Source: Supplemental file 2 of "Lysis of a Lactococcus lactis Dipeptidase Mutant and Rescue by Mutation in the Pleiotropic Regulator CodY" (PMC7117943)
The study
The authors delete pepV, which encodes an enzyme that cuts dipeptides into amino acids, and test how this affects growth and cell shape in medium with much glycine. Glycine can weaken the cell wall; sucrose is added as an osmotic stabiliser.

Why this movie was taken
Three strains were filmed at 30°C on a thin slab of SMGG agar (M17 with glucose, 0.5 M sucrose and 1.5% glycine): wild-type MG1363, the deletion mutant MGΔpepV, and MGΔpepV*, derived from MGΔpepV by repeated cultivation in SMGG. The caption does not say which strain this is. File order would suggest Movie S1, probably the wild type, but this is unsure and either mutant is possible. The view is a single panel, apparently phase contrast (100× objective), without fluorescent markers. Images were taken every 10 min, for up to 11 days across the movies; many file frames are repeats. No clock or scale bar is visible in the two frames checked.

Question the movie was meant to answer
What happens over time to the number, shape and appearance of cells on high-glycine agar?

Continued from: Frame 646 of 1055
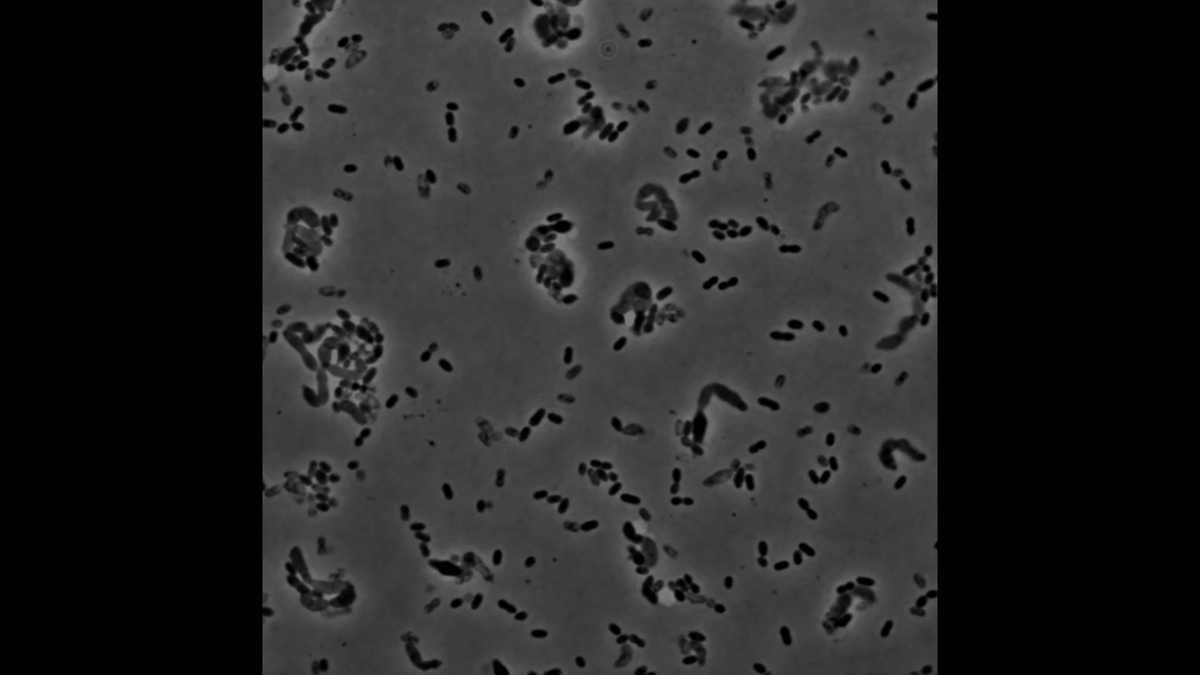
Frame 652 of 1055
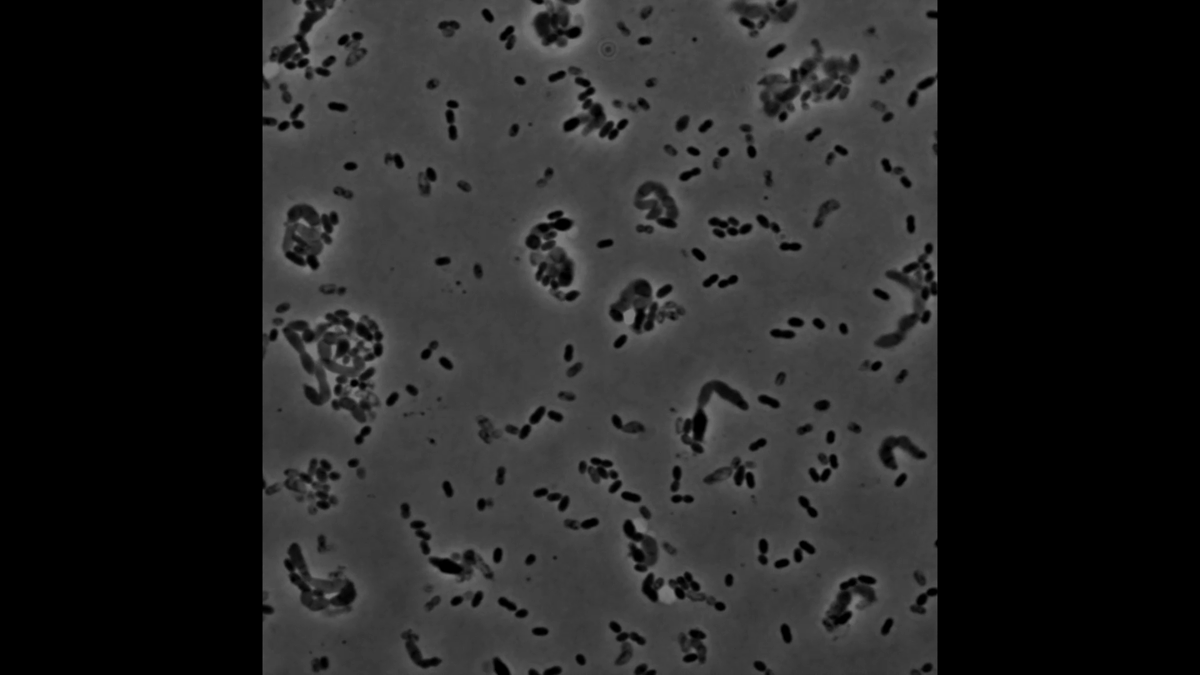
The population is essentially unchanged, and the only event that stands out from drift is a small rearrangement inside the large left cluster. Several compact cells along its upper rim shift and spread, and the curled, enlarged cells within take on a slightly rounder arrangement. This happens in one step and then persists. Such a brief move is more likely cells slipping past one another, as elongating neighbours push against the agar and each other, than a burst of new wall synthesis. A small change in focus could exaggerate it.

Elsewhere, the looped middle cell, the arch at the lower right and the bent cell below the middle keep their shapes. The compact cells match one to one, with no completed division and no clear new ghost. Pale and dark partners remain side by side, so the septa between them still seem to isolate living from failed compartments. The interval is too short to judge growth, and the strain remains unidentified.

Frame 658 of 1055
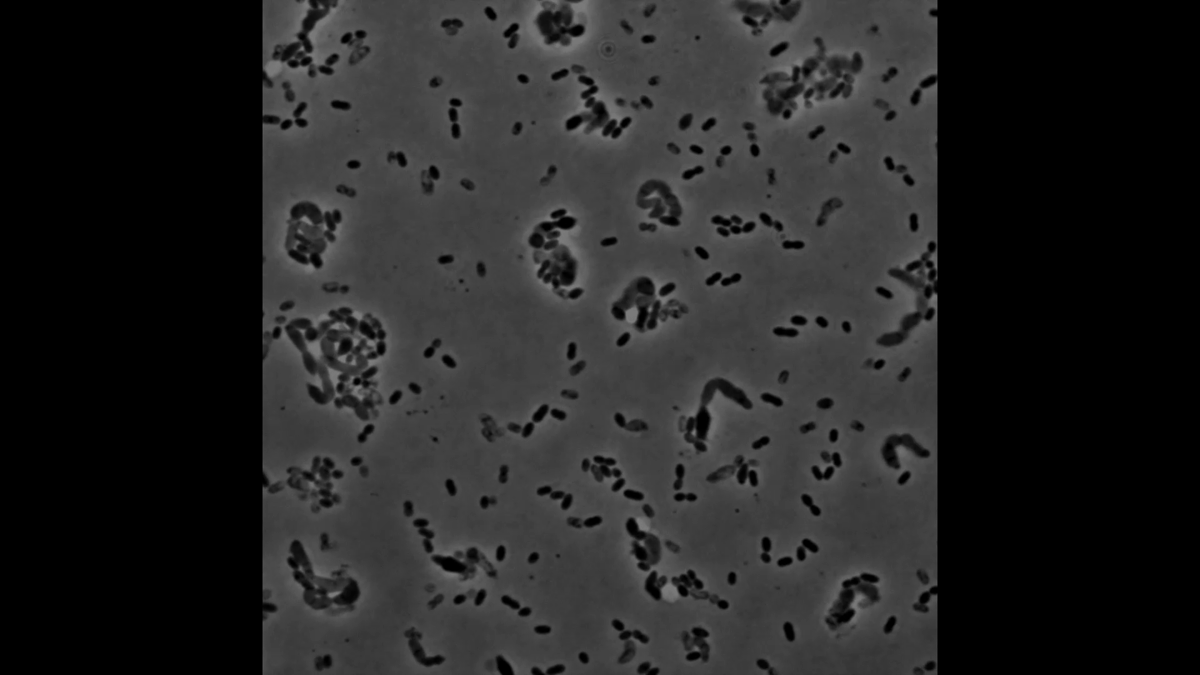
The population did not visibly change over this interval, which probably covers two 10-minute steps. The whole field shifted together, but the compact singles, pairs and chains still match one to one, with no completed division and no clear new loss of contents.

The enlarged cells keep their form: the looped middle cell, the sharply bent cell below it and the arch at the lower right are no longer or wider than before. In the large left cluster, the curled cells and the compact cells around them stay close to their recent arrangement, and any slight further rounding is too small to separate from focus. The earlier slip there has therefore not set off a continuing collapse or spread. That fits elongating cells that move past neighbours now and then and otherwise stay wedged between them and the agar. This pause is too short to show that wall growth has stopped, and it does not identify the strain.

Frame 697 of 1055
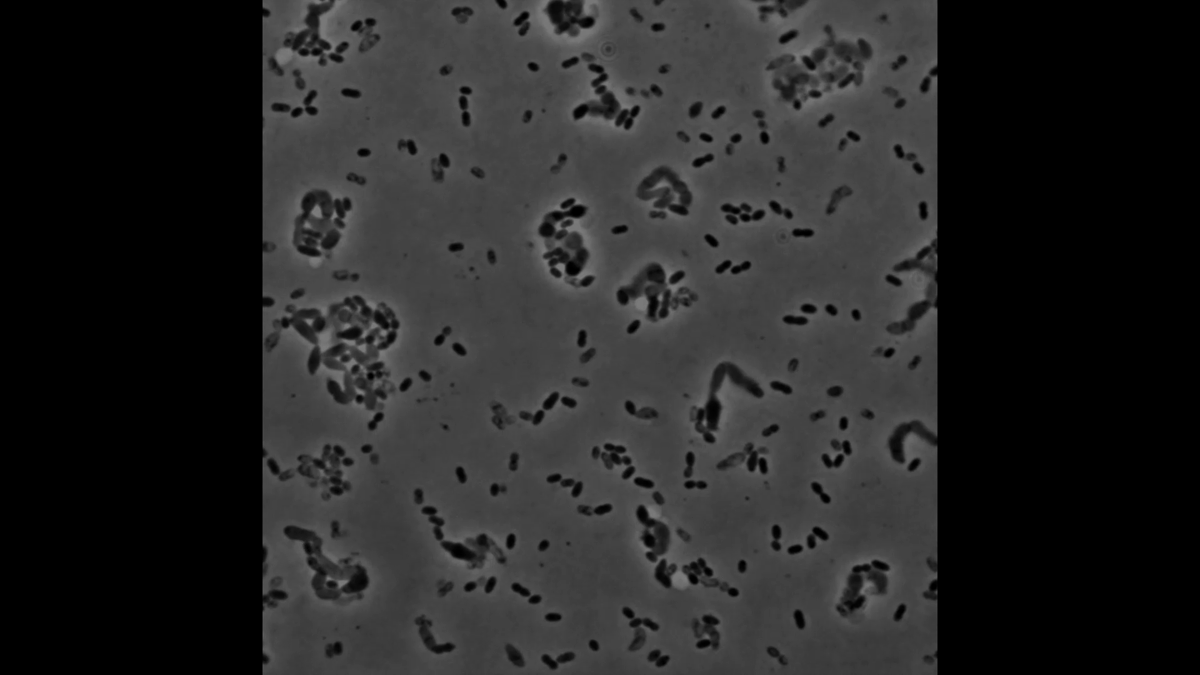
The enlarged cells in the large left cluster come apart into shorter units. This is spread over many images rather than one jump: the long body along the cluster's outer edge first narrows between its pointed segments, one segment then swings outward step by step, and the curled ring opens soon after. Such a gradual release fits septa that had already formed, with joints that give way or hinge as the cells on both sides keep elongating and push against their neighbours. At least some long bodies are therefore joined cells that can separate, although the pieces are large spindles rather than normal ovoids.

Elsewhere, the looped middle cell kinks from a rounded arch into an angular bend, and the club at the lower left swings outward. A dark spindle at the lower edge turns mottled grey, probably losing contents. The compact cells remain undivided, and the strain remains unidentified.

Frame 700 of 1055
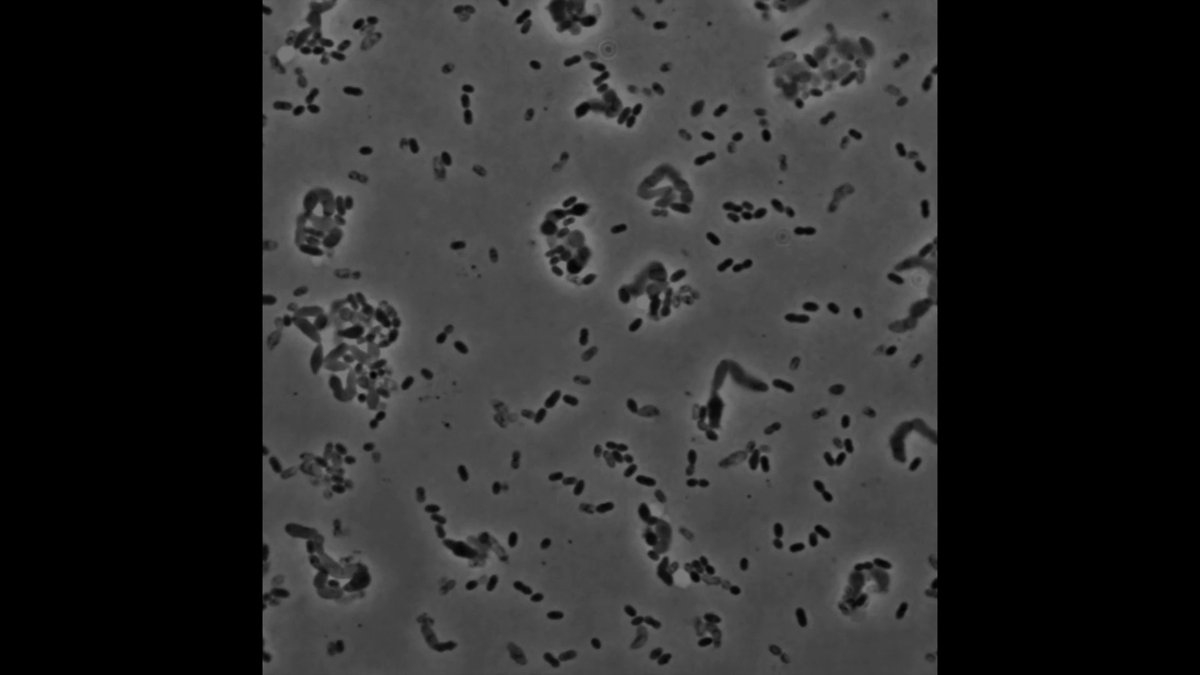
The population is almost unchanged over this interval, which probably covers only one or two 10-minute steps. The compact cells still match one to one, with no completed division and no clear new ghost. The one clear event is at the lower rim of the large left cluster, where a hooked body curls its free end upward into a U in a single step. So brief a move is more likely stored bending strain being released as the body slips against the agar or a neighbour than new wall growth. The separated spindle jutting from the outer edge holds its position, so the release is local.

The long, bent cell below the middle changes slightly too: its free arm swings outward, toward the neighbouring compact pair, so the bend opens a little. Slow elongation against the agar, or slippage past it, could cause this, but the move is too small to measure growth. The spindle at the lower edge stays mottled and keeps its outline, again pointing to content loss without rapid wall dissolution. The strain remains unidentified.

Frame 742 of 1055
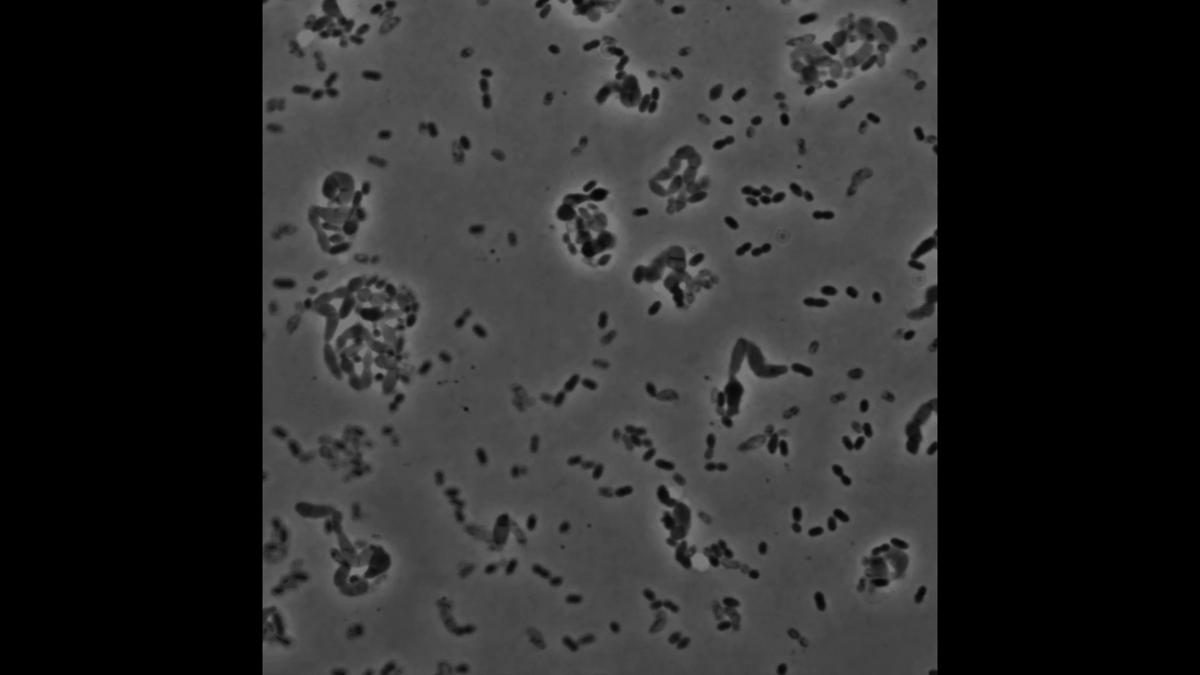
The enlarged cells keep elongating and buckling, and some long bodies now resolve into separate units. The free arm of the bent cell below the middle kinks as its tip meets the neighbouring compact cells, while a sharp notch gradually divides its two arms at the apex. A late septum probably formed there, so this bend is becoming a joint between cells rather than a curve in one cell. The looped middle body also folds into several lobes.

In the large left cluster, the spindles that jutted out fold back along the rim and the group becomes rounder, probably through continued elongation under confinement. In the group above it, an arched body rounds into a broad, nearly spherical shape, by curling or loss of wall rigidity.

Death remains local: beside the large cell at the centre, one compact cell fades quickly while its neighbour stays dark, and a dark spindle at the lower left pales abruptly. Other lower-left cells are defocused, so their paling is not counted. Most compact cells remain undivided.

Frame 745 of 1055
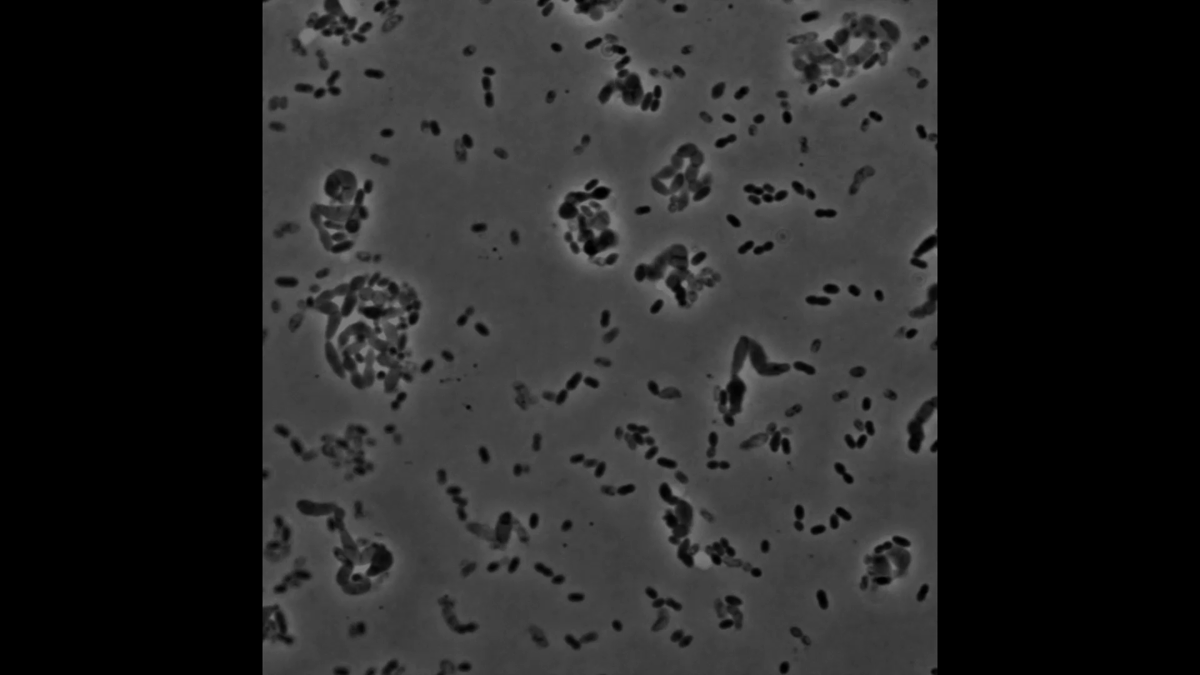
The population did not visibly change over this interval, which probably covers only one 10-minute step. The whole field moved together, and the compact singles, pairs and chains still match one to one, with no completed division and no clear new ghost.

The enlarged cells also hold their shapes. In the bent cell below the middle, the two arms stay joined at the notched apex, and the kinked free arm still rests against its compact neighbour. If a septum has formed at that notch, as I suggested, the wall linking the two sides has not yet been cut, which fits slow daughter separation. The broad, rounded body in the group above the large left cluster neither bursts nor pales, so its envelope, probably helped by the sucrose, still retains its contents. This pause is too short to judge growth, and the strain remains unidentified.

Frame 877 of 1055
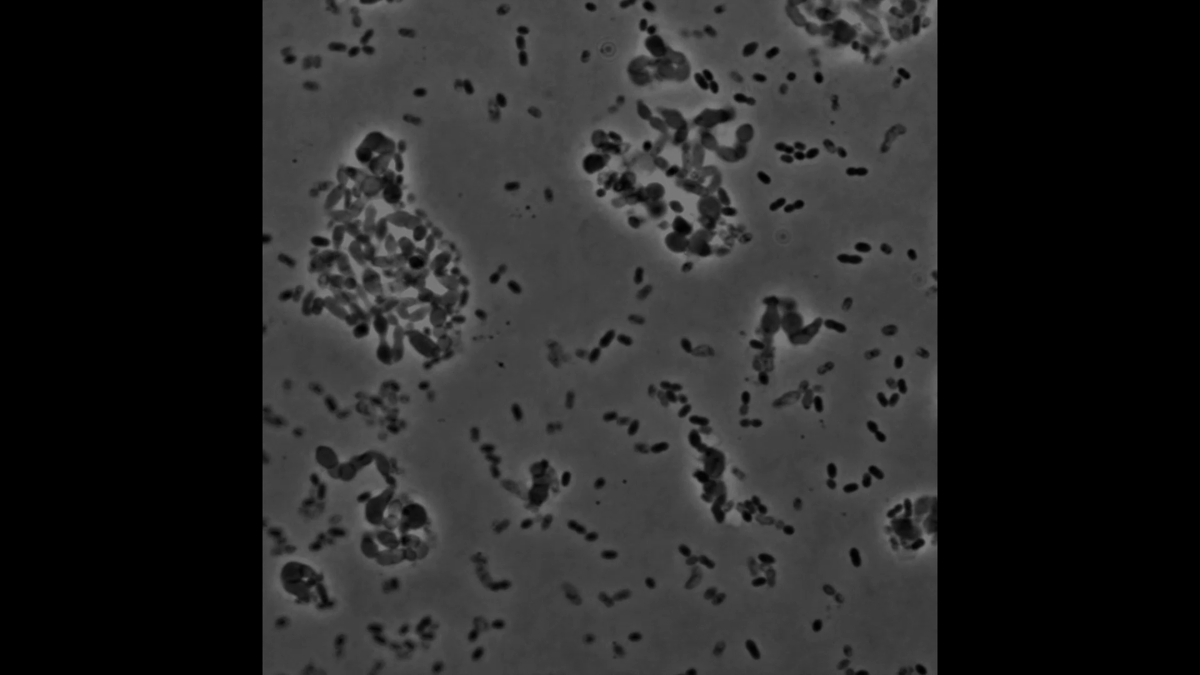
The enlarged minority is now multiplying as well as swelling, so my description of its growth as unproductive no longer holds for these lineages. The large left cluster divides into many more short spindles and lemon-shaped cells, and spreads until it joins the group above it. The looped middle body opens into branching-looking chains of segments that bridge its two neighbouring clusters, making one colony. Septation is therefore catching up with elongation, but daughters remain attached and misshapen.

Shape control is still poor. At this colony's lower edge a swelling cell rounds into a large dark sphere, and in the last step that sphere shrinks while a grey sphere appears against it. That is too fast for growth and is probably cytoplasm bulging through a gap in the wall. The two arms of the bent cell broaden into plump bodies, and the dark body below them abruptly becomes a mottled remnant while the arms survive, so lysis again stops at a compartment boundary.

Isolated compact cells remain undivided. The growing lineages may have acclimated, gained a mutation, or used amino acids from lysed neighbours; the movie cannot decide, and it does not identify the strain.

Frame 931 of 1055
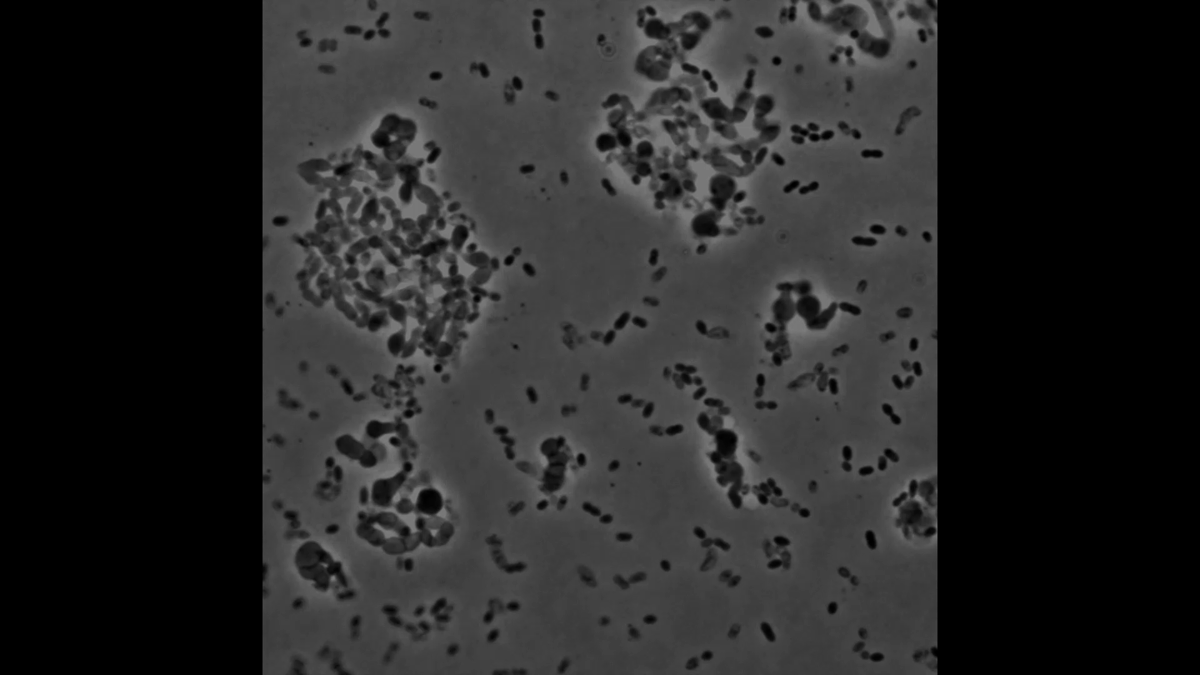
The growing lineages keep multiplying, and within the same colonies some cells septate better while others lose rod-like shape altogether. The large left cluster spreads outward as its spindles become winding chains of shorter, more numerous segments, so septa now form more often although daughters still separate slowly. In the upper central colony, chains lengthen and fan out toward the group above.

Elsewhere, wall insertion seems to lose its direction. In the lower-left colony a swollen cell rounds into a compact, very dark sphere. In the chain below the middle, a grey, swollen body turns almost black within one step, too fast for growth, so its contents probably condensed as it lost water into the sucrose medium. At the lower edge of the upper central colony, the large grey sphere and the small dark body it arose against collapse in the same step to faint rings, while a large dark neighbour survives. Their joint failure suggests that the two still shared one cytoplasm and membrane, without a septum between them. Even the sphere leaves a thin outline for a while, but much less than the ghosts of compact cells.

Isolated compact cells still do not divide, so recovery remains confined to a few lineages. The strain remains unidentified.

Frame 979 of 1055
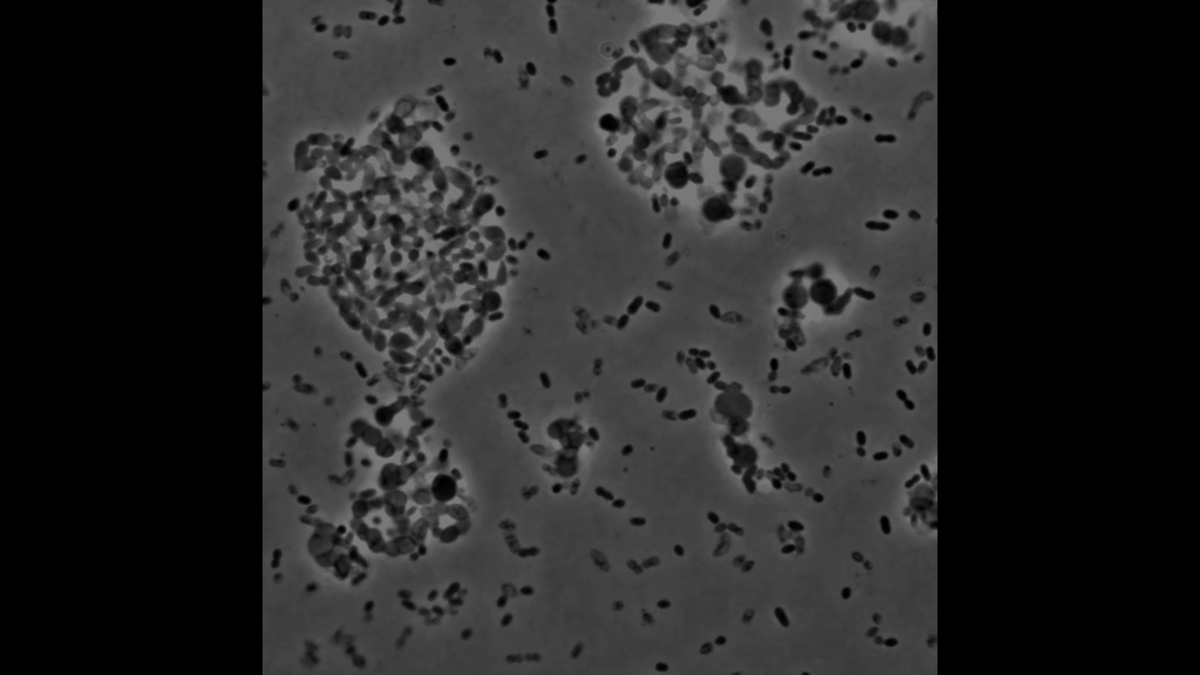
The growing lineages keep multiplying, and septation increasingly keeps pace with elongation. In the large left colony, long winding chains give way to more crowded, shorter oval and lemon-shaped units. The lower-left group divides into many segments and fills toward its neighbours. The upper central colony expands until its edge pushes and turns the nearby row of compact cells, which still do not divide.

Envelope failure continues within these recovering colonies. At the top of the left colony, two lobes of a dark body pale abruptly midway through the interval but keep their outlines, while the other lobes stay dark, so septa had already isolated them. In the chain below the middle, a large grey sphere appears in one step near the end, just as the almost black body beside it shrinks. The sphere is therefore probably that body's contents, escaping through a wall gap and diluting, perhaps joined by the small pale blebs already there. In contrast, a sphere in the upper central colony enlarges gradually and stays dark, presumably helped by sucrose. Better septation therefore has not restored reliable shape control, and the strain remains unidentified.

